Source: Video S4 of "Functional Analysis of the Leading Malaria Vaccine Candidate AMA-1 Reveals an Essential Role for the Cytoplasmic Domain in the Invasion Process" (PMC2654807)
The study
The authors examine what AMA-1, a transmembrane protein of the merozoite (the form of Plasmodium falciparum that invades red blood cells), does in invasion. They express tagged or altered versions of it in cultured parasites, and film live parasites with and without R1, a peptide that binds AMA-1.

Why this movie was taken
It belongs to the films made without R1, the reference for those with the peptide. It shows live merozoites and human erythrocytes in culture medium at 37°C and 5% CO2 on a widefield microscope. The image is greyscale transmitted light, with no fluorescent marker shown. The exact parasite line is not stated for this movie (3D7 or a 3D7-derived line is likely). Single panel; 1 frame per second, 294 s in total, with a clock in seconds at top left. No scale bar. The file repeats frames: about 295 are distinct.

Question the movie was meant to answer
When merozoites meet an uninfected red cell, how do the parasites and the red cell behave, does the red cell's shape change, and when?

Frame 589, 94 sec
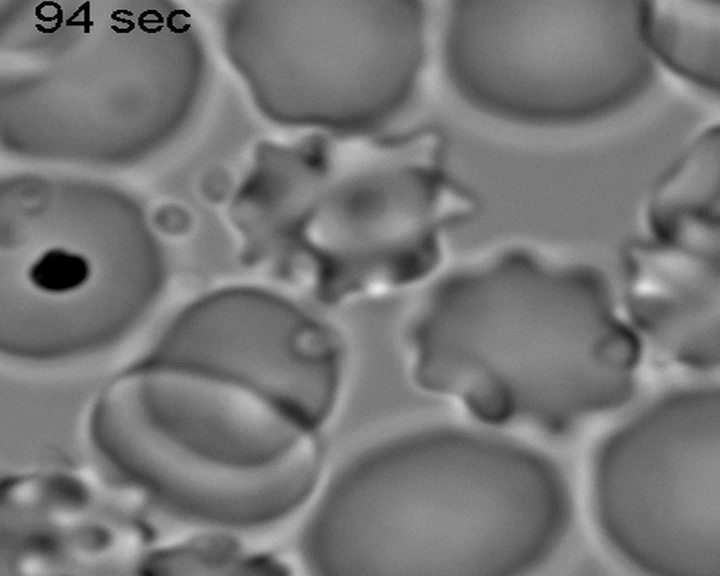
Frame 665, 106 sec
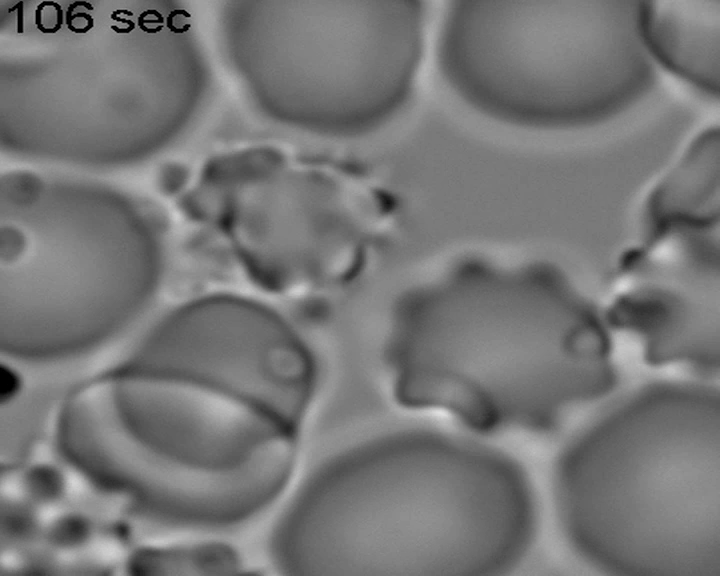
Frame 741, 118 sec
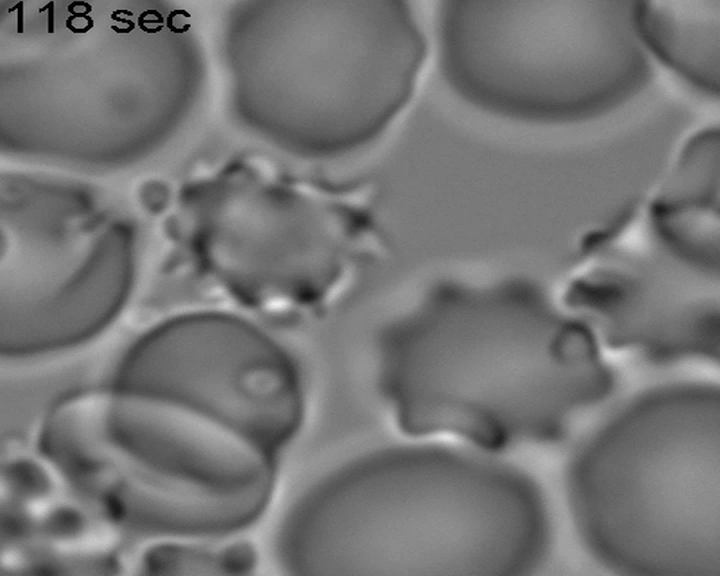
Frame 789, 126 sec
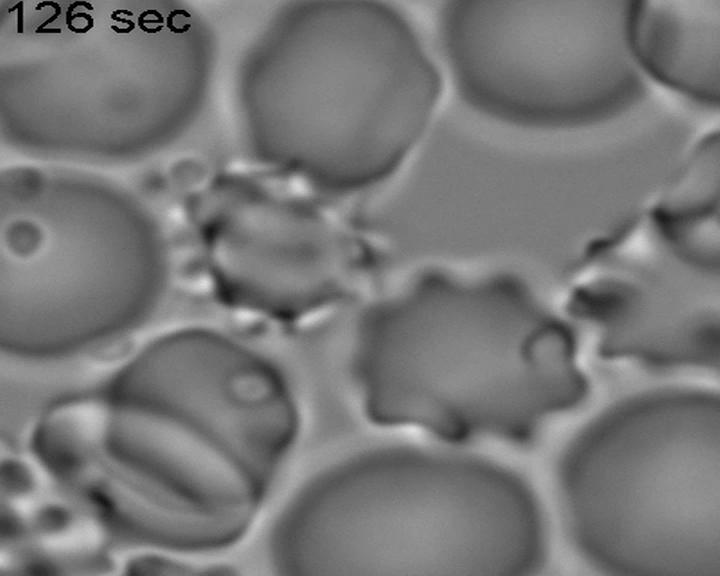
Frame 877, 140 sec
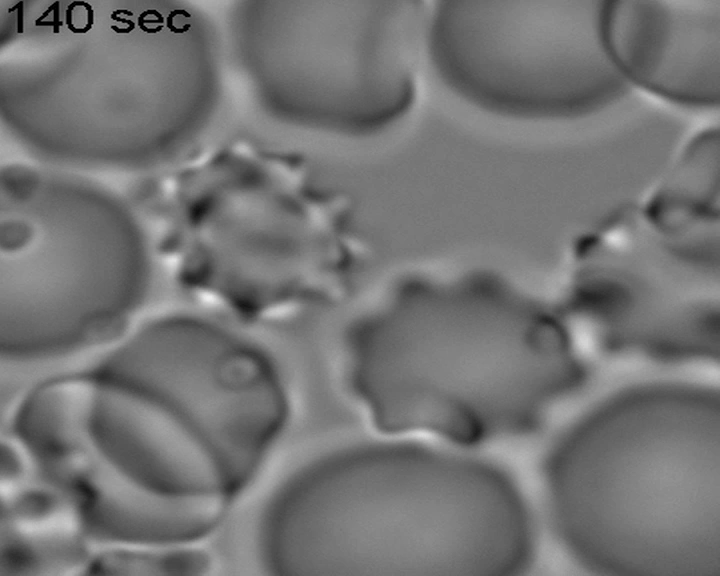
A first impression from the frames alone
A complete echinocytosis and recovery cycle lasting about 90 s. Frames: the margin scallops at 79-83 s, the cell is a compact echinocyte by 94 s, its knobs shorten and its outline spreads from about 152 s, and it is mostly smooth by 167-168 s. It stays uncrenated to 294 s, while two cells crenated from the start keep their spikes. Established: post-invasion echinocytosis is known, but recovery is reported to take minutes. Inference: such quick reversal points to a small or rapidly corrected perturbation (lipid scrambling then flippase action, or a brief volume change) rather than lasting dehydration. It also rules out a general medium change that would relax every spiky cell.

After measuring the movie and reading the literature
Attacked red cell spikes, then recovers quickly
One human red cell attacked by malaria parasites became a small spiky ball and returned to a nearly smooth outline within about a minute and a half; the paper already reports this recovery, with a shorter time, while the one measured series I could read gives five to ten minutes for this parasite.

In 1 of 1 cell that became crenated during this film, the shape cycle is real. A large red cell beside a freshly ruptured schizont is indented by merozoites from about 20 to 64 s. Its margin scallops at about 79-84 s, it is a compact spiky echinocyte at 94-150 s, and its outline is mostly smooth by 165-168 s. Texture in a circle following the cell rises from 17 to 25 and falls to 15, with half-points at 91 and 163 s. Projected area falls from about 39,900 to 22,700 pixels and returns to 39,900. The cycle is 72 s at half height and about 85 s from scallop to smooth, close to the reader's 90 s.

Some measurements are less tidy. Area does not regain its earliest value of 44,080, and edge roughness ends slightly above its start. The crenated control neighbour also loses some texture, 20.7 to 15.9, while the target smooths, and then regains it. A small optical change may therefore contribute. It does not explain the cycle, because the neighbour keeps its scallops to the eye and the target stays uncrenated to 294 s. Area at 92-122 s is invalid.

The finding is already in the source paper. It calls the event reversible echinocytosis and shows this cell every 8 s in Figure S4. The legend gives onset about 40 s after invasion and recovery about 40 s later. The second number is too short against the authors' own panels, which are spiky from 88 to 152 s.

The speed is the only point of interest. A small P. falciparum series gives 426 s, range 313-576, and another group states 5-10 minutes. This single cell is faster. A larger series timed the phase, but I could not see its values. In the other films, 0 of 4 crenated cells recover, but each film ends after less than a minute of full spiking, so they test nothing about duration.

Cause is untested. No film measures volume, lipid asymmetry or calcium. Correction of excess rhoptry lipid by flippases has already been proposed, and Gardos inhibition did not affect crenation elsewhere. I could not see an internal parasite with confidence; invasion rests on the legend, and echinocytosis also follows blocked entry. I judge this ordinary echinocytosis after merozoite attack, already reported, with a modest correction to its duration.

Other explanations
(1) Aborted or partial entry giving a smaller perturbation (about 25%, a sub-case of the above). For: no certain internal parasite; echinocytosis occurs without entry in S7. Against: authors state at least one invasion; R1/RON2-blocked cells are reported to recover more slowly.
(2) Cell turning or focus as the whole explanation (about 5%). For: the crenated control's texture dips in the same interval. Against: smoothing is gradual, area nearly doubles back, the neighbour's scallops stay visible, the target stays uncrenated to 294 s. Not settled by 3D imaging, which is absent.
(3) Medium or glass effect (about 7%). Against: the neighbouring crenated cell does not relax and untouched smooth cells do not crenate. Contact with glass is not excluded.
(4) Gardos-channel water loss as the trigger: PMC8206130 found no link between Gardos inhibition and echinocytosis; not tested here.

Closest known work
PMC2654807 (source, opened): nearest; same cell and same cycle. Left as new: only the longer measured duration (72-85 s instead of about 40 s).
PMC3515438 (opened): same sequence; onset 30-70 s after internalisation; P. falciparum duration 426 s (313-576), P. yoelii 125 s (104-172) and 168 s (91-283), 9-12 events. This one cell is below the P. falciparum range.
PMC4344246 (opened): lag 31-38 s, duration 5-10 min; already proposes excess outer-leaflet rhoptry lipid corrected by flippases; blocked invasions often slow to recover.
PMC8206130 (opened): lasts a few minutes; sphering begins with surface-area loss; no Gardos link found.
PMC7644091 (opened): timed the start and end of echinocytosis; values are in a figure I could not see, so durations near 80 s are not excluded.
PMC8184214 (opened): onset timing only. Gilson and Crabb 2009 is cited by these and was not read.

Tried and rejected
Area at 92-122 s (contour captured a neighbour; discarded). Edge roughness (rises and falls, but noisy and ends slightly above its start; support only). Search for the internal parasite at 38-64 s and later: pale spots and dents, none certain. Focus or medium change as the sole cause: judged unlikely from neighbours, though the control's texture dips too. Recovery in S2, S5, S7: films end too early. Tests that could not be run: 3D imaging, lipid or calcium reporters, channel inhibition, a distribution of recovery times.

